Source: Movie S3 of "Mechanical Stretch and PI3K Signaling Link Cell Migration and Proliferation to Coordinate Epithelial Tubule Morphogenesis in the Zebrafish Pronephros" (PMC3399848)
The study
The authors film the pronephros, the kidney of the zebrafish larva, in living, anaesthetised transgenic fish, and test how epithelial cell movement, cell stretch, cell proliferation and PI3K signalling relate to one another as the tubule takes shape.

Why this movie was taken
It is the earliest of three recordings made at different times after adding the PI3K inhibitor LY294002 (30 µM); this one starts immediately after addition. The fish is the ET11-9 enhancer-trap line, in which GFP (green) marks pronephric epithelium; the paper describes its GFP domain as the distal tubule, though one legend calls traced ET11-9 cells proximal. The head is to the left. Each frame is a flattened confocal stack, 20 min apart; the caption gives 42 frames (about 14 h; the file has 43) and an age of 2.5 to 3 days post-fertilisation. There is no printed clock or scale bar. The image lies above a horizontal line; the area below is blank in the first and last frames.

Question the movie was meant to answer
In the first hours of LY294002 exposure, do the labelled tubule cells move or not, and if they move, in which direction and how fast?

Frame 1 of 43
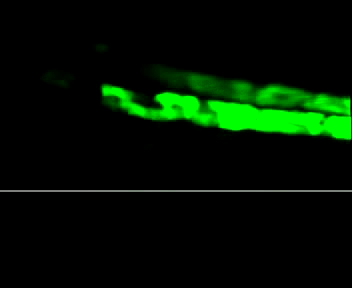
The zebrafish pronephros is a pair of epithelial tubules that carry filtrate from a midline glomerulus near the head back to the cloaca, modifying it on the way. Earlier work showed that these epithelial cells migrate collectively toward the head while staying joined to one another. They start slowly on the first day, before the glomerulus filters, and speed up sharply at about 28.5 hours, reaching 6–8 µm per hour [PMC6131511]. The proximal tubule compacts into coils and the distal segments stretch [PMC5069491]. Luminal flow is thought to drive the migration, because the speed rises as flow begins. PI3K makes PIP3 at the membrane, which in many migrating cells supports leading-edge protrusion, so LY294002 tests whether tubule cells need it; the drug also inhibits related kinases such as mTOR.

The ET11-9 epithelium has only just met the drug, so this frame is effectively the starting position. GFP-positive cells form a continuous, nearly straight tubule toward the tail. Toward the head it narrows and bends into a tight loop, then a thin limb, suggesting that folding is already under way. The dimmer parallel band is probably the opposite, deeper tubule. Two faint patches lie ahead of the labelled ends, roughly one in line with each tubule, so they are probably dim pronephric cells rather than neighbouring tissue. GFP saturation hides most cell borders in the near tubule, leaving the loop, the anterior tip and a small notch toward the tail as landmarks. One frame cannot show whether the cells are moving.

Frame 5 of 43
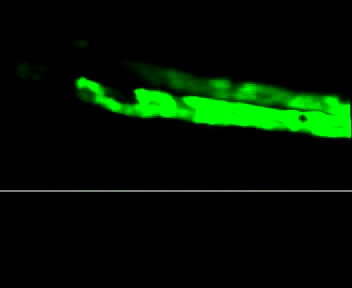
Over these first 80 minutes, the whole labelled pronephros shifts quickly toward the head, probably because a settling fish adds to whatever migration is present. The tip, loop, notch and opposite tubule each advance by roughly one tubule width, and the two faint patches ahead of them do much the same. That agreement does not separate crawling from drift, because the patches lie roughly in line with the tubules and may be migrating epithelium themselves. The time course says more: the shift falls to about half its starting rate or less, as if the mounted fish were settling or straightening. A barely detectable spot on the yolk side, away from both tubules, moves only about half as far as they do. If it marks still tissue, the epithelium is sliding past it, but it is too faint to settle the point, and LY294002 cannot yet be said to have stopped or spared migration.

The ET11-9 epithelium stays continuous, with no sign of acute damage. The loop becomes more compact around its hollow, and the limb ahead of it straightens slightly, which could mean continued folding under local compression. A slight tilt of the fish, combined with flattening and saturated GFP, could produce the same change. The notch now appears as an enclosed unlabelled spot, probably a weakly expressing cell or a gap.

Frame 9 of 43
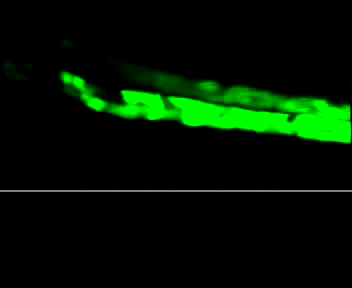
The labelled epithelium keeps moving headward at about half its earlier rate, so the initial settling has largely faded and a steadier movement remains. That remainder could be collective migration or slow drift or growth of the larva. The near tubule, opposite tubule and faint patches still move in the same direction, but not rigidly: the tip and both patches gain a little on the loop, unlabelled spot and opposite tubule. Slight lengthening of the epithelium would do this, and so would the slight tilt of the fish. The patches' shared motion does not argue against crawling, since they are probably dim cells of the same tubules.

The epithelium changes shape locally. The unlabelled spot opens again into a cleft facing the opposite tubule, a faint groove appears farther toward the head, and the loop's hollow narrows. In the thin limb, bright bodies, probably single cells or small groups, become more distinct. This could reflect cells rounding or rearranging, but tilt or reduced saturation could also expose existing borders. Without an untreated fish, none of it can be credited to PI3K inhibition.

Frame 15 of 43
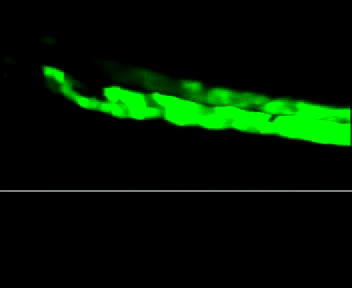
Roughly 4 h 40 min into LY294002, the labelled epithelium advances headward at a steady pace, much as a tubule migrating as one sheet would. Tip, loop, cleft, the faint patch near the tip and the opposite tubule all move by nearly equal distances, close to a third of a tubule width per hour. In companion recordings that include still tissue, an untreated distal tubule, and a tubule 24 h into LY294002, migrate at about the same speed. Such uniform movement therefore does not count against crawling, though growth, straightening or slow drift of this fish could contribute, because no still landmark is visible.

Tip-to-cleft length barely changes, so this stretch of tubule is neither lengthening nor visibly compacting. Cells advancing together at one speed would keep that length, as would cells simply carried with the fish.

The loop's hollow briefly opens, then narrows to a slit, probably from slight folding or continued tilt, since the tail end turns relative to the tip. In the thin limb most of the separate bodies blend into a smoother band, leaving one bright body near its bend, which weakens my earlier suggestion of cells rounding. The epithelium remains continuous, with no obvious toxicity.

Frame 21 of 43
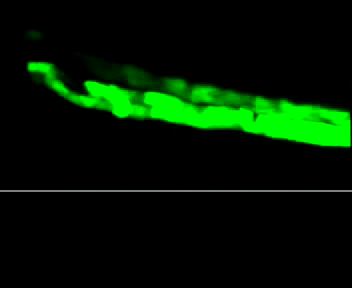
About 6 h 40 min into LY294002, the epithelium stops advancing as one piece, and neighbouring stretches of the near tubule move at different speeds. A bright body in the thin limb, probably one cell or a small group, advances step by step and gains on the tip and the faint patch beside it, closing roughly a third of its distance to the tip. The loop keeps the tip's pace and its crest gains slightly. The front edge of the thick tubule behind it lags, moving about two-thirds as far, so the link between them widens. The cleft moves slightly farther than the patch, so the stretch between front edge and cleft shortens by several per cent.

This would fit uneven headward crawling, with cells crowding in the limb and just ahead of the cleft. The loop's hollow closes over and the bend near the tip sharpens, as tighter folding would produce. Tilt, or GFP brightness passing from one cell to another, could mimic part of it, and the front edge is only a brightness border. The opposite tubule's bright stretch keeps close to the tip's pace. Rigid drift cannot produce such differences, so if they are real, PI3K inhibition has not fully stopped movement, but its effect on speed cannot be judged without a control.

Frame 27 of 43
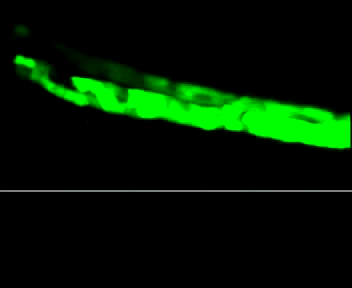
About 8 h 40 min into LY294002, the epithelium just behind the loop recovers the ground it lost in the previous two hours. Its front edge outpaces the faint patch mainly in the first 40 minutes, then travels with it, ending at nearly its former spacing. The short link to the loop becomes a tight V, while the stretch back to the cleft lengthens again. This would fit cells advancing in stop-and-go fashion, pulling on tissue behind as they catch up, though tilt or GFP saturation could shift the apparent edge both ways.

The anterior tip, loop and cleft keep close to the patch's pace, and the limb's earlier gain does not continue. In the opposite tubule the leading stretch now outpaces both patch and cleft by about a third, while a section farther back does not. That tubule may be migrating unevenly and stretching, but a slow roll would also displace deeper tissue differently.

The cleft narrows to a curved slit, probably as its borders come together or the view changes. Headward movement continues at a nearly unchanged rate, so PI3K inhibition has not clearly abolished it, but a partial drug effect on speed cannot be judged.

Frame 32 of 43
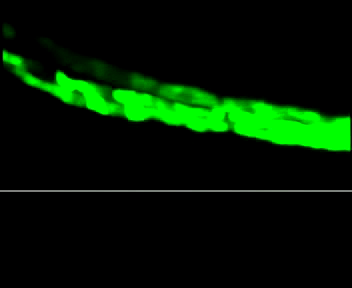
About 10 h 20 min into LY294002, the anterior epithelium refolds while the near tubule keeps advancing headward at an even pace. The loop's crest sharpens and rises toward the opposite tubule, while its base joins the thin limb more broadly around a small hollow. Continued compression could cause this buckling, but the fish also tilts further and could change the view.

Loop, front edge behind it and cleft all advance about as far as the faint patch, so the previous stretching behind the loop does not continue. The opposite tubule still gains modestly on the patch, most clearly in its bright stretch, so its faster advance persists in weaker form. A bright body in the limb also gains a little, mostly late, and its blurring outline makes that uncertain. The anterior tip has reached the field edge and is no longer a usable landmark.

The cleft straightens into a dim gap across almost the whole near tubule, and fine dark slits appear nearby. These may be cell borders or lumen revealed as GFP saturation falls; a break in the epithelium is not established.

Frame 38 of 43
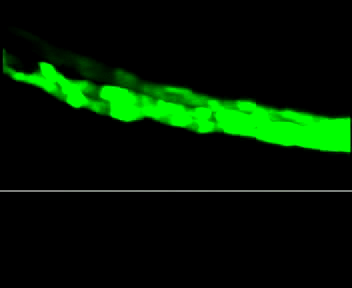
About 12 h 20 min into LY294002, the loop is folding tighter and advancing faster than the near tubule behind it. The base of its rear arm swings headward first, over roughly 40 to 60 minutes. The crest then keeps pace and leans toward the head, so the arch flattens into an oblique band and its hollow closes to a slit. The crest and rear arm both outpace the front edge of the near tubule and the cleft, and the dimmer link behind the loop lengthens to roughly twice its former extent. This would fit local headward movement that compacts the fold and stretches its trailing link, but tilt, or GFP falling out of saturation at the arm's rear edge, could exaggerate it.

The opposite tubule also advances unevenly: its leading stretch moves nearly as far as the loop, while the part beside the near tubule's middle moves only about half as far. The faint patch has left the field, though as a probable piece of epithelium it could not have fixed absolute speed anyway. Just ahead of the cleft, grooves now set off a two-lobed body, probably a few cells whose borders are becoming visible. The movement argues against a complete block of epithelial rearrangement, without excluding slowing by the drug.

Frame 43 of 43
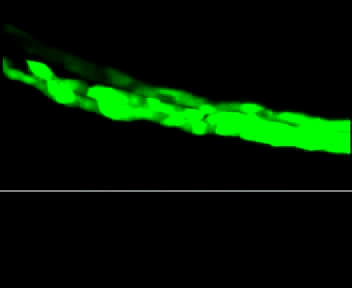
After 14 h in LY294002, part of the near tubule is still moving headward, and it now slides past the opposite tubule. The loop and the front edge behind it advance together by similar amounts, so the link between them no longer lengthens. The deeper tubule's brighter stretch gains only about half as much, and a bright patch along the border facing it slips slightly tailward. That opposed movement is hard to explain by simple drift, though a roll of the fish, which is still tilting, could contribute.

The two-lobed body advances least, so the stretch ahead of it lengthens while the epithelium behind the cleft closes on it and its lobes change shape. This would fit uneven collective migration, with cells pulled apart in one place and crowded in another. The crest becomes a lens-shaped body joined by a narrow neck, perhaps a few cells elongating or the fold turning.

Overall, movement appears to persist in the headward direction under the drug. Without a fixed landmark, scale or control, its true speed and any partial slowing remain unknown.

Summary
The pronephric tubule is a continuous epithelium carrying filtrate from the glomerulus toward the cloaca. Earlier work showed that its cells migrate collectively toward the head, at up to 6–8 µm per hour [PMC6131511], compacting the proximal tubule and stretching the distal segments [PMC5069491].

At the start of LY294002 exposure, the ET11-9 epithelium already had a loop near the head. Both tubules, with two faint patches ahead of them, then moved headward, fast for about 80 minutes and at a much steadier rate afterwards. The early excess probably includes settling of the fish. Between about 4 h 40 min and 8 h 40 min the limb, front edge and cleft advanced at different speeds: the front edge lagged and then caught up, and the opposite tubule's leading stretch began to gain. From 10 h 20 min to 14 h, the loop advanced slightly more than the cleft, the link behind the loop widened, and the arch became a lens-shaped body on a neck. Loop-to-cleft length nevertheless ended close to its starting value. The tubule stayed largely continuous, with no obvious collapse.

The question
The labelled tubule moves headward throughout, at roughly 4% of the field width per hour initially (frames 1–9) and about 2% afterwards (frames 9–43), close to a third of a tubule width per hour. This is probably mainly collective migration after the early phase, but the movie alone does not prove it, because no still landmark remains in view. The faint patches do not count against it. They lie roughly in line with the tubules, and in the companion recording 24 h into LY294002 similar patches travel with the tubules while the yolk stays nearly still. There the drug-treated tubule migrates at about 2% of its field width per hour, and an untreated distal tubule moves at about 1–2% past a still neighbouring cell; relative to tubule width, these speeds resemble the later rate here. So LY294002 does not visibly stop headward movement in the first 14 h. The early slowing cannot be credited to the drug, and without a scale or a matched untreated fish, partial inhibition cannot be excluded.

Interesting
1. The loop remodels while the spacing between loop and cleft stays within a few per cent throughout. Folding may therefore depend on local cell shape or growth as well as on compression from behind. Confidence is low to moderate, because tilt can mimic folding. Membrane-labelled, unsaturated 3D imaging with matched controls would test it.

2. An unlabelled spot becomes a cleft, and the epithelium just ahead later becomes dimmer and lobed while the tubule behind stays bright. This could be a segment boundary, a compliant zone where cells stretch, or local cell loss. LY294002 reduces tubule cell division in younger embryos [PMC5069491], so stretch here might go unrelieved. Confidence is moderate in the change but low in the cause. Segment markers, a junction reporter, division and death reporters, and laser cuts to measure tension would separate these.

3. The two tubules do not keep step: the opposite one gains in the middle of the recording (frames 21–32), then the near tubule slides past it late on (frames 38–43). They may migrate at different and changing rates, perhaps because their flow differs. Confidence is low, since roll would look similar. Tracking photoconverted cells in both tubules against somites, while measuring flow, would test it.

